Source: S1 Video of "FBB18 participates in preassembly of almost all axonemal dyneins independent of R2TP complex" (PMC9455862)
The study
The authors work with the single-celled green alga Chlamydomonas reinhardtii, which normally carries two motile cilia about 12 µm long. They ask what FBB18, the relative of the human protein CFAP298, does for cilia and for the axonemal dyneins, the motors that drive ciliary beating. They compare wild-type cells with an fbb18 mutant and with mutant cells given full-length or shortened FBB18.

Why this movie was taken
It is the wild-type reference in a set of three motility movies; the other two show mutant cells expressing a shortened or a full-length FBB18. The cells are untreated and carry no fluorescent marker. According to the methods, ciliary beating was imaged by phase contrast with a 40x objective, so grey levels show optical contrast only. Single panel. Captured at 400 frames per second (2.5 ms per frame) and played at 10 per second; 61 frames, about 0.15 s if none were dropped. No clock or scale bar is given.

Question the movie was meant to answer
How do wild-type cells and their cilia move, if at all, over a fraction of a second?

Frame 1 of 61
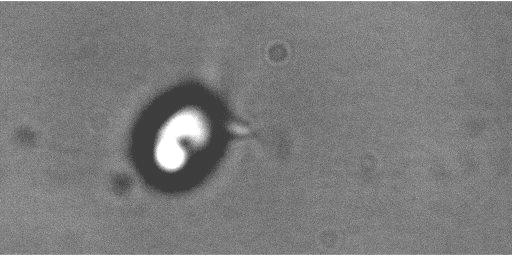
This is a single wild-type Chlamydomonas cell, whose two cilia normally arise side by side from basal bodies at the anterior pole and pull the cell forward. Inside each cilium, outer and inner arm dyneins use ATP to slide neighbouring doublet microtubules. Because the doublets are tethered and the motors are switched on in turn, sliding becomes bending. In other recordings of this species the cilia beat at roughly 50–60 Hz [PMC9683786] in a breaststroke, with a sweeping power stroke and a curled recovery stroke, so one cycle would span about seven or eight of these frames. The movie sets the reference for what a full set of dyneins achieves, against which the fbb18 rescue strains can be judged.

Here the oval cell body, thick and refractile enough to saturate the phase contrast, carries a short fine projection on one flank, with a faint patch further out along the same line. This is probably one cilium, traceable only in part because the rest lies out of focus or is moving fast. A hazy patch at the nearer end of the body's long axis could belong to the second cilium, which would make that end the anterior, but one frame cannot settle this. Nor can it show whether the cilia are beating or the cell is swimming.

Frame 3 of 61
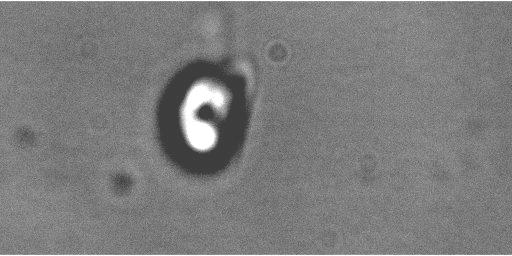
The cell is swimming, and this interval probably captures the end of a power stroke and the first part of recovery. The visible cilium points out from the flank and then slants rearward; by now it arches over the leading shoulder with its outer shaft trailing along the flank. Meanwhile the body advances about a quarter of its length toward that end, past stationary specks, so it is not drifting with the medium, and that end is probably the anterior. If the body is about 10 µm long, that is roughly 500 µm/s, well above the usual mean of 100–200 µm/s. Such bursts fit thrust from coordinated dynein-driven sliding; viscous drag leaves essentially no coasting.

The body also turns about 25° away from the sweeping cilium and its internal refractile pattern changes, suggesting unequal thrust, a tilt of the body, or both. A hazy patch beyond the leading end may be the second cilium out of focus, so synchrony cannot be judged.

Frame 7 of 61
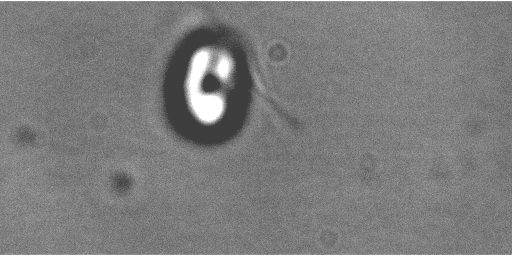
The cell goes through a recovery stroke and then a power stroke, so the body slips back before it surges ahead. At the start the visible cilium is folded against the flank. It rises into a forward hook with its tip still trailing, while the body retreats by under a tenth of its length. The cilium then extends, swings straight out and sweeps rearward, and the body advances about a third of its length. With negligible inertia at this scale, the motion follows the stroke: the extended shaft pushes more fluid than the curled one, giving net progress.

The body turns away from this cilium during the power stroke. The out-of-focus cilium ahead swings toward the opposite side, suggesting a roughly synchronous breaststroke.

A rearward slant returns after about five frames, implying roughly 80 Hz; this and the final jump suggest dropped frames or unusually fast beating.

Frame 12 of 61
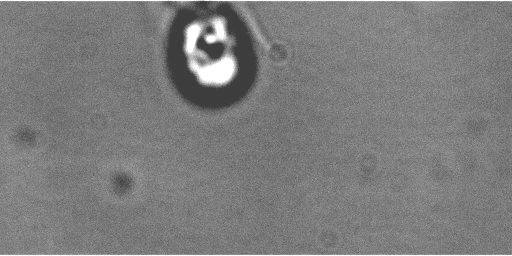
The cell completes another full beat, and the two cilia can now be seen working as a pair. After the rearward slant, the clearer cilium recovers as a forward hook with its tip trailing along the flank. Both cilia then reach ahead of the anterior pole, open into a V and sweep apart, the clearer one ending slanted rearward again. This supports a near-synchronous breaststroke and confirms which end is anterior.

The body slips back about a tenth of its length as the cilia reach forward, then advances about 0.4 during the sweep, a net gain of roughly 0.3 per beat. The repeated five-frame cycle makes an isolated dropped frame less likely as the explanation for the roughly 80 Hz estimate; regularly skipped frames or genuinely fast beating remain possible.

The refractile interior changes abruptly late in the power stroke. Wild-type cells are known to roll only once or twice a second [PMC7617974], so tilt or a focus shift is likelier than rolling.

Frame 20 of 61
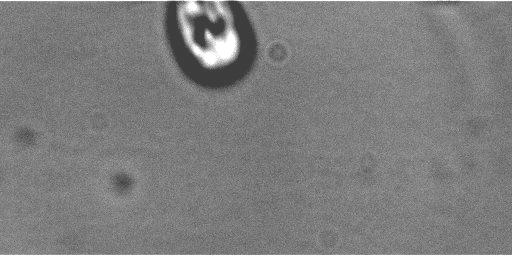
The cell completes another recovery and power stroke, then recovers and starts a third push. The clearer cilium folds closer to the flank, and both cilia next reach ahead in a V while the body slips back about 0.15 of its length. The less clear cilium then swings outward as the body surges nearly half its length within two frames. The body slips back again and edges forward at the end, so it repeats its cycle in four to five frames, agreeing with the earlier rate. The asymmetry is what drag predicts at negligible inertia.

The anterior and most of both cilia are now beyond the field, so body motion stands in for the last stroke.

The refractile interior stretches along the swimming axis in mid-surge, re-forms, and stretches again at the end while the body is almost still. The rear edge also stays sharp through the surge, so a slight tilting of the body within each beat explains the change better than motion blur.

A hazy, bending filament two body lengths away is probably a neighbouring cell's cilium, also beating.

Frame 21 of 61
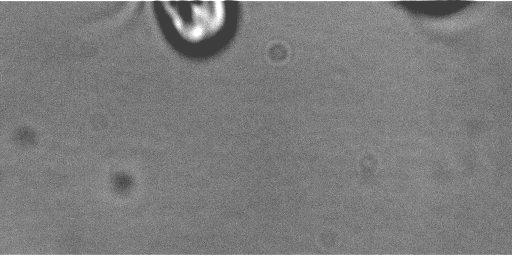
The cell drives through the power stroke it had just begun, and the body lunges along its long axis by nearly a third of its length in this one frame, while the specks stay put. One cilium now comes back into view beside the flank, curving outward and rearward, as expected when dynein-driven sliding swings the extended shaft back against the fluid. This confirms that the earlier edging forward was the start of a push. The other cilium is not visible, so synchrony cannot be checked. For a 10 µm body in 2.5 ms, the lunge implies over 1 mm/s, implausibly fast even for a power stroke, so regularly skipped frames now look likelier than genuinely faster beating.

The distant filament does belong to a neighbouring cell: its body edge moves into the field as its cilium goes from reaching ahead to curving across close to the body, probably its own power stroke. The two cells pushing together may be chance.

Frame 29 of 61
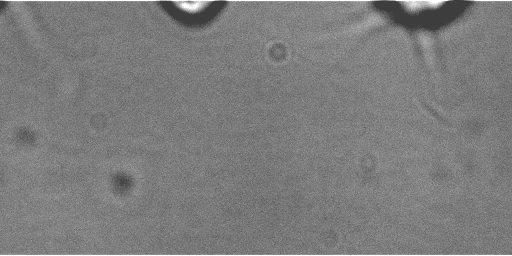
Three cells are now beating, and the neighbour shows the breaststroke clearly. Its clearer cilium, on the side away from the first cell, uncurls ahead of the body, straightens and swings sideways and rearward as the body advances. Both cilia then curl into tight loops beside the anterior and re-extend forward as the body slips back. The paired loops show near-synchronous recovery: bending the shaft close to the body reduces backward drag, as alternating dynein activity would allow.

The first cell, now seen only by its rear, slips back, pushes forward and slips back again with the same five-frame cycle, netting about 0.3 body length. The neighbour gains roughly a quarter of its width per beat while swimming the opposite way, so bulk flow cannot explain either movement. A third cell enters with a cilium that loops and extends in step with the neighbour's.

The first two cells slip back together twice, strengthening the earlier hint of matching phase. Similar wild-type frequencies plus chance probably suffice; hydrodynamic coupling cannot be tested over so few beats.

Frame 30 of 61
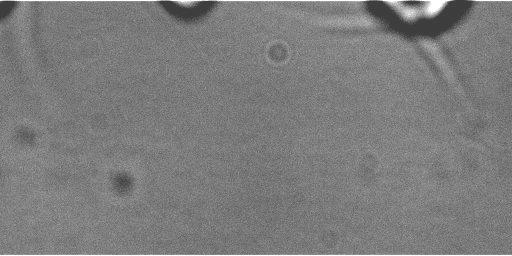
The neighbour is now in its power stroke, and both of its cilia are driving it. The angle between them widens from roughly a right angle to well beyond one, each shaft rotating by a similar amount away from the anterior. The proximal shafts stay fairly straight as they sweep, consistent with nearly synchronous, mirror-image bending. The body advances only about 0.05 of its width, much less than the first cell's earlier lunge, probably because this is the early part of the sweep.

The first cell's rear also moves forward, in the opposite direction, so these two cells push together again as they previously slipped back together. The third cell's cilium changes slant while more of its body enters the field, probably also during a push, although its faint outline leaves the stroke phase uncertain. The matching phase thus persists for another part of a beat, but similar frequencies and chance still explain it adequately.

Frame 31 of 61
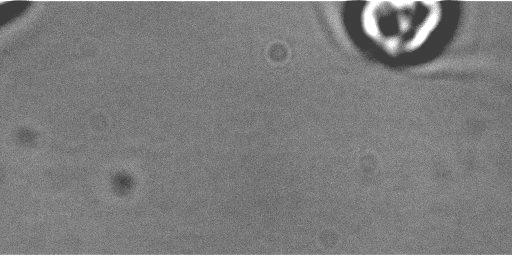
The neighbouring cell drives through the main part of its power stroke, and the body surges by roughly a third of its width while the specks stay fixed. One cilium, which had pointed out sideways, now trails back along the flank, and the other swings from reaching ahead to projecting sideways. Although the two shafts look different on screen, they stay nearly mirror-symmetric about the swimming direction, and the angle between them opens to well past a straight line. That fits dynein-driven bending progressing at a similar rate in both cilia, so they push together and steer the cell along a nearly straight path. The larger advance supports reading the previous small step as the early sweep. If the body is about 8–10 µm wide, it again implies about 1 mm/s, more support for skipped frames.

The first cell's rear has left the field and the third cell's body enters further, probably both by pushing. The third cell's forward-reaching cilium is no longer distinct and may have swept back against its body.

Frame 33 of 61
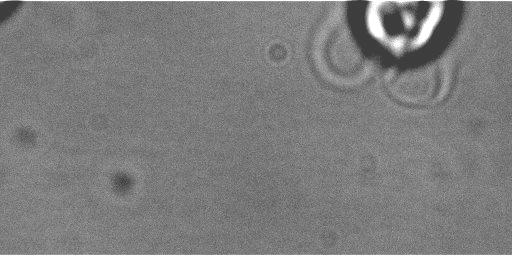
The neighbouring cell finishes its power stroke, then both cilia enter recovery. The sideways cilium first sweeps further rearward, bending around the anterior shoulder while the other stays along the opposite flank. The body edges forward by less than a tenth of its width, so most of the thrust had already been delivered. Both shafts next bow into loops beside the anterior, and the body slips back slightly.

Each loop leaves the anterior and bends back toward the flank, as expected when a principal bend forms near the base and travels tipward through shifting dynein activity. Keeping the distal shaft close to the body and drawing it partly along its own length reduces backward drag. The two loops differ in shape, perhaps from a small phase difference or body tilt, but the cilia have switched phase nearly together.

The third cell's visible edge also retreats, probably in recovery, so its phase still matches. Loops forming within one frame add to the case for skipped frames.

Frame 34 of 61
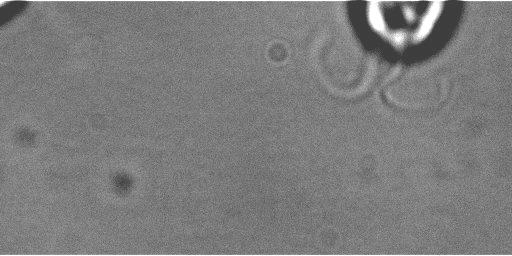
The neighbouring cell is midway through its recovery stroke, with both cilia carrying their bends outward from the base. Each proximal shaft has swung to point more directly forward while the rest of the shaft still curls back beside the anterior, so the bends now sit further ahead of the body. This fits a shift in dynein activity that moves the bend tipward and leaves a straighter shaft behind it, ready for the next sweep. The body slips back by roughly 6% of its width, nearly straight along its axis, suggesting balanced backward drag on the two sides.

One cilium makes a broad arc; the other has a short, straight base tilted toward the midline, then a sharp bend, and its outer part is faint. That supports a slight phase or tilt difference within an otherwise synchronous recovery.

The third cell's edge, which had just withdrawn, moves slightly inward again while the neighbour is still slipping back. It has probably begun its next push a little earlier, so the two are not exactly in phase.

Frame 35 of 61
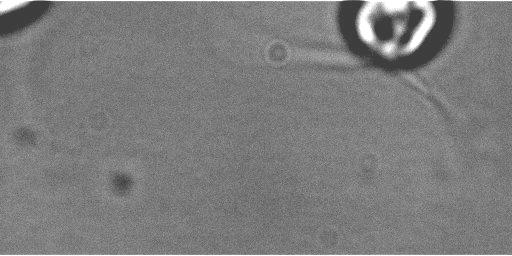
The neighbouring cell leaves recovery and enters a new power stroke, with the bends of both cilia unrolled into extended shafts. One cilium, looped beside the anterior in the last frame, now projects almost straight out sideways, and the other slants forward and outward in a gentle curve. This fits the recovery bend having run off toward the tip while dynein activity switches sides, leaving a stiff shaft to push fluid. The body reverses its slip and advances obliquely by about a tenth of its width, roughly along the line between the two cilia, so their pose can look uneven yet remain close to mirror-symmetric.

Pose and step size closely match those five frames earlier, so this second cell shares the first cell's apparent cycle.

The third cell enters much further, continuing the advance it began one frame before the neighbour. Its cycle is therefore similar but probably slightly ahead. Its own cilium is too faint to stage.

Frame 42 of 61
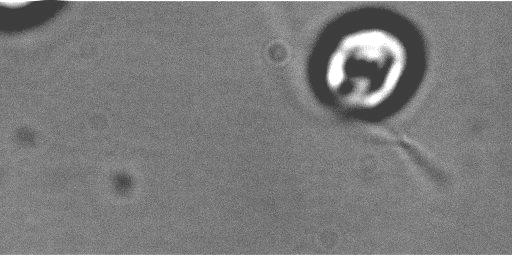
The neighbouring cell finishes one power stroke, recovers, and is well into the next. Both shafts sweep back along the flanks as the body surges, then curl into a pair of loops. There the basal segments stand side by side, pointing forward, while the outer shafts double back, so each recovery bend can pass outward at low drag. Both cilia then unroll ahead of the body, open apart and sweep rearward again. The body slips back about 0.15 of its width during recovery, then advances about 0.3 in the new push.

The starting pose returns after about six frames, or nominally 67 Hz, and a net gain near 0.3 body width per beat would imply perhaps 170–230 µm/s. Both are closer to known wild-type values than the earlier estimates. Even so, one single step carries the body a quarter of its width while the next barely moves it, so uneven or skipped frames remain likely.

The third cell slips back while the neighbour surges and advances while the neighbour slips, so the earlier match in phase does not persist, favouring chance over coupling.

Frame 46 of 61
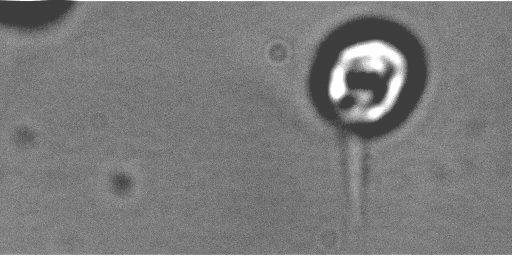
The neighbouring cell finishes its power stroke, recovers, and resets a cilium for another push. Both shafts reach their rearmost pose as the body advances about a tenth of its width. At least one then forms a tight forward hairpin, with a fainter arc beside it probably belonging to the other. The body meanwhile slips back by slightly less than it had advanced. The bend presumably passes tipward as dynein activity shifts, because one cilium next stands straight ahead of the anterior, edged on both sides by phase fringes, and the body edges forward again. The second cilium can no longer be picked out, so whether it has reset at the same time is not shown.

Neither hairpin nor body changes much for one frame, whereas the steps on either side are large. Uneven frame spacing could explain this as well as a slow phase of recovery.

The third cell moves along the field edge during this recovery, then partly withdraws as the neighbour edges forward, again out of phase.

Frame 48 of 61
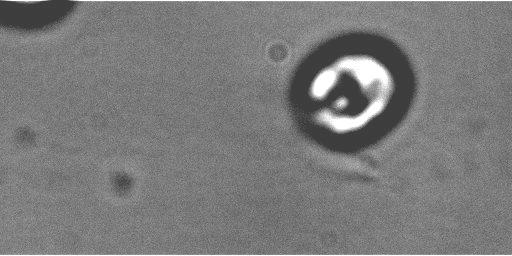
The neighbouring cell starts its next power stroke, but here it turns as well as advances. The visible cilium keeps a fairly straight shaft as it leans about 15° to one side, then swings through a further 50° or so to lie back along that flank. The body advances about 0.07 and then 0.13 of its width, while its anterior and refractile interior rotate about 20–30° the opposite way. With negligible inertia, that turn is what torque from one sweeping shaft would produce if the other cilium's push did not balance it. The other cilium cannot be traced; it may be lagging, or sweeping out of focus with the beat plane tilted, so lost synchrony is not shown.

The third cell hardly moves during this push, so the two cells remain out of step.

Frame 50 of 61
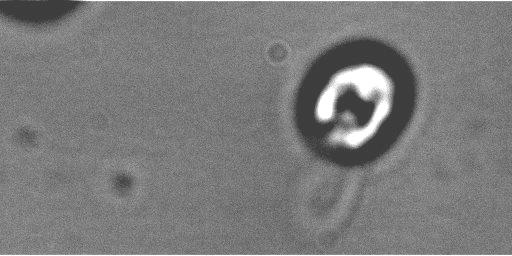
The neighbouring cell finishes its power stroke, then at least one cilium starts recovery, and the turn largely reverses. The visible shaft first presses closer to the flank as the body edges forward by about 0.05 of its width. A faint loop then replaces it, reaching half a body width ahead of the anterior and doubling back. The loop's contour is near one cilium length, so it is probably a single recovering cilium, though fringes and poor focus leave unclear which one.

The anterior and interior rotate back by roughly 15–20°, so most of the previous turn was rocking within the beat, not lasting steering. A cilium swinging forward would reverse the torque, but the body keeps creeping forward instead of slipping back, so a late push from the other cilium may contribute.

A similar hairpin appeared about six frames earlier, agreeing with the nominal 67 Hz estimate. The third cell withdraws slightly at the end, its cilia still unseen.

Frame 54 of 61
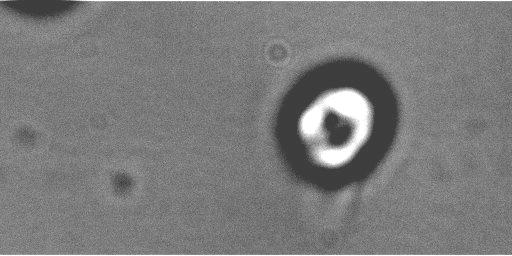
The neighbouring cell resets a cilium, repeats its turning power stroke and is soon back in recovery. The recovery loop unrolls into a gently bowed shaft ahead of the anterior as the body slips back about 0.03 of its width. The shaft then straightens and swings about 50° toward the same side as in the previous beat, while the body turns roughly 15° the other way and advances in growing steps. After the largest step, about 0.18 of its width, the body has turned at least part way back and a faint forward loop is visible again, its apex blurred by a stationary speck. This repeated rocking supports a brief torque imbalance within each beat, though the second cilium is still too unclear to show whether it lags or is out of focus.

Loop-to-loop progress is about 0.25 body width, but in only four frames rather than six. The final step skips the rearward pose entirely, which revives uneven frame spacing as an explanation.

The third cell's edge barely moves, then withdraws during the neighbour's largest step, so the two cells again show no shared phase.

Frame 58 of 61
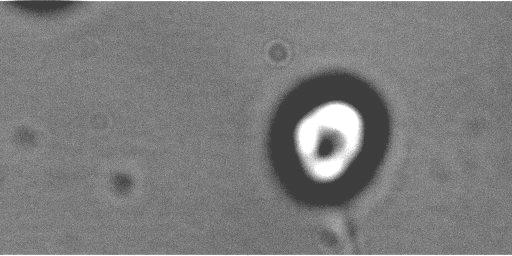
The neighbouring cell finishes a recovery stroke, resets a cilium, then makes another push. The forward loop changes little at first, then unrolls into a fairly straight shaft ahead of the anterior while the body slips back about 0.08 of its width. The body next edges forward, then jumps about 0.2 of its width, for a net gain of roughly 0.13. As before, a forward-swinging cilium costs less ground than dynein-driven sweeping regains.

The sweep itself is not caught: after the jump, a faint line lies beside the anterior much as it did four frames earlier, so the cilium has probably swept and re-entered recovery. Two near-still steps between larger ones, and a second four-frame cycle (100 Hz if spacing were even), strengthen the case for uneven or missing frames. The second cilium remains untraceable.

The third cell's edge retreats slightly at first and then hardly moves, without matching the neighbour's reversal.

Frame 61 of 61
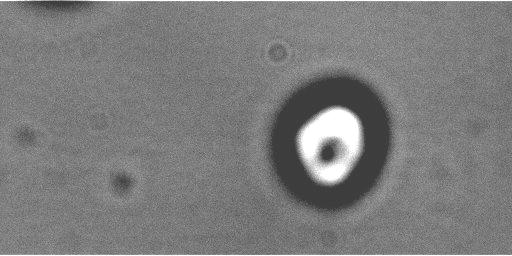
The neighbouring cell creeps to the end of a push, stalls, then slips back slightly, so its cilia are probably in recovery as the movie ends. The body advances about 0.05 of its width, barely moves for one step, then retreats about 0.04, far less than in earlier surges. The visible cilium shortens from a line ahead of the anterior to a stub at its base, then disappears. It has probably bent out of the focal plane or folded close to the body, where phase contrast hides it. Its stage is therefore inferred from body motion. The near-still step resembles earlier ones and could be balanced thrust and drag or closely spaced frames; it does not show that beating paused.

The third cell has almost left the field; with only a sliver of its edge showing, its small last movements cannot be staged.

Overall, these wild-type cells gain ground through repeated, mostly near-synchronous breaststrokes wherever both cilia can be followed. Nominal beat rates stay uncertain because frame spacing is probably uneven.

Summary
Each wild-type cell swims by beating two cilia, in which ATP-driven dyneins slide doublet microtubules and tethering converts sliding into bending. With negligible inertia, an extended shaft sweeping rearward pushes the body ahead, and a curled shaft returning forward costs less ground. From 0 to about 75 ms (nominal times) the first cell swims out of view, repeatedly slipping back 0.1–0.15 body length and surging 0.3–0.4, with a cycle of about five frames. A neighbour, swimming roughly the opposite way, enters at about 50 ms and shows the stroke best: its cilia sweep apart at 72–75 ms, form paired loops at 80 ms and extend again by 85 ms. From about 117 ms it rocks within each beat, with only one cilium traceable. Its body creeps, then slips slightly back by 150 ms, probably in recovery. A third cell crosses the field edge. The nominal rate averages about 80 Hz in the first cell and 75 Hz in the neighbour, whose single beats span 4–7 frames. That is above the 50–60 Hz known from other work [PMC9683786]. Small and large steps tend to alternate from frame to frame here and in the two companion movies, so uneven or missing frames probably inflate it.

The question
The movie answers the question clearly for the kind of movement and partly for its numbers. Wild-type cells swim anterior-first with a repeated breaststroke, and their two cilia are nearly synchronous wherever both can be followed. Frames 7–12 show the first cell's slip-and-surge cycle with its cilia opening together; frames 29–35 show the neighbour's paired sweep, recovery loops and reset; frames 36–42 show a further cycle. Stationary specks and opposite swimming directions rule out bulk flow. Net gain is roughly 0.3 body length or width per beat, which does not depend on frame timing. Beat rate, speed and lasting synchrony remain uncertain because frame spacing is probably uneven, no scale is given and one cilium is lost after about frame 45. FBB18's role cannot be judged from wild type alone.

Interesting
1. The neighbour turns about 15–25° and largely back within successive beats (frames 46–54). Unequal or delayed thrust from its two cilia could cause this, as could a tilted beat plane; the wild-type beat is known to be slightly non-planar [PMC7617974]. I am fairly sure of the rocking but not its cause. Imaging both cilia at 1,000 frames per second or faster, ideally in three dimensions, would separate these.

2. Cells lose ground during recovery, and the loss varies from about 0.03 to 0.15 of body length or width. This may reflect how tightly the cilia fold, hence how dyneins shape recovery. The slips are clear; their variation is uncertain, since uneven frames can miss the extremes. Tracing waveforms against displacement in wild type and in mutants lacking inner or outer dynein arms would test it.

3. Two cells push and slip together for several beats (frames 21–31). The third cell at first seems to match the neighbour, runs slightly ahead by frame 34 and is clearly out of step by frame 42. Chance with similar frequencies is likeliest; hydrodynamic coupling is a weak possibility. Long recordings of pipette-held cells at controlled separations would test whether phase locking depends on distance.

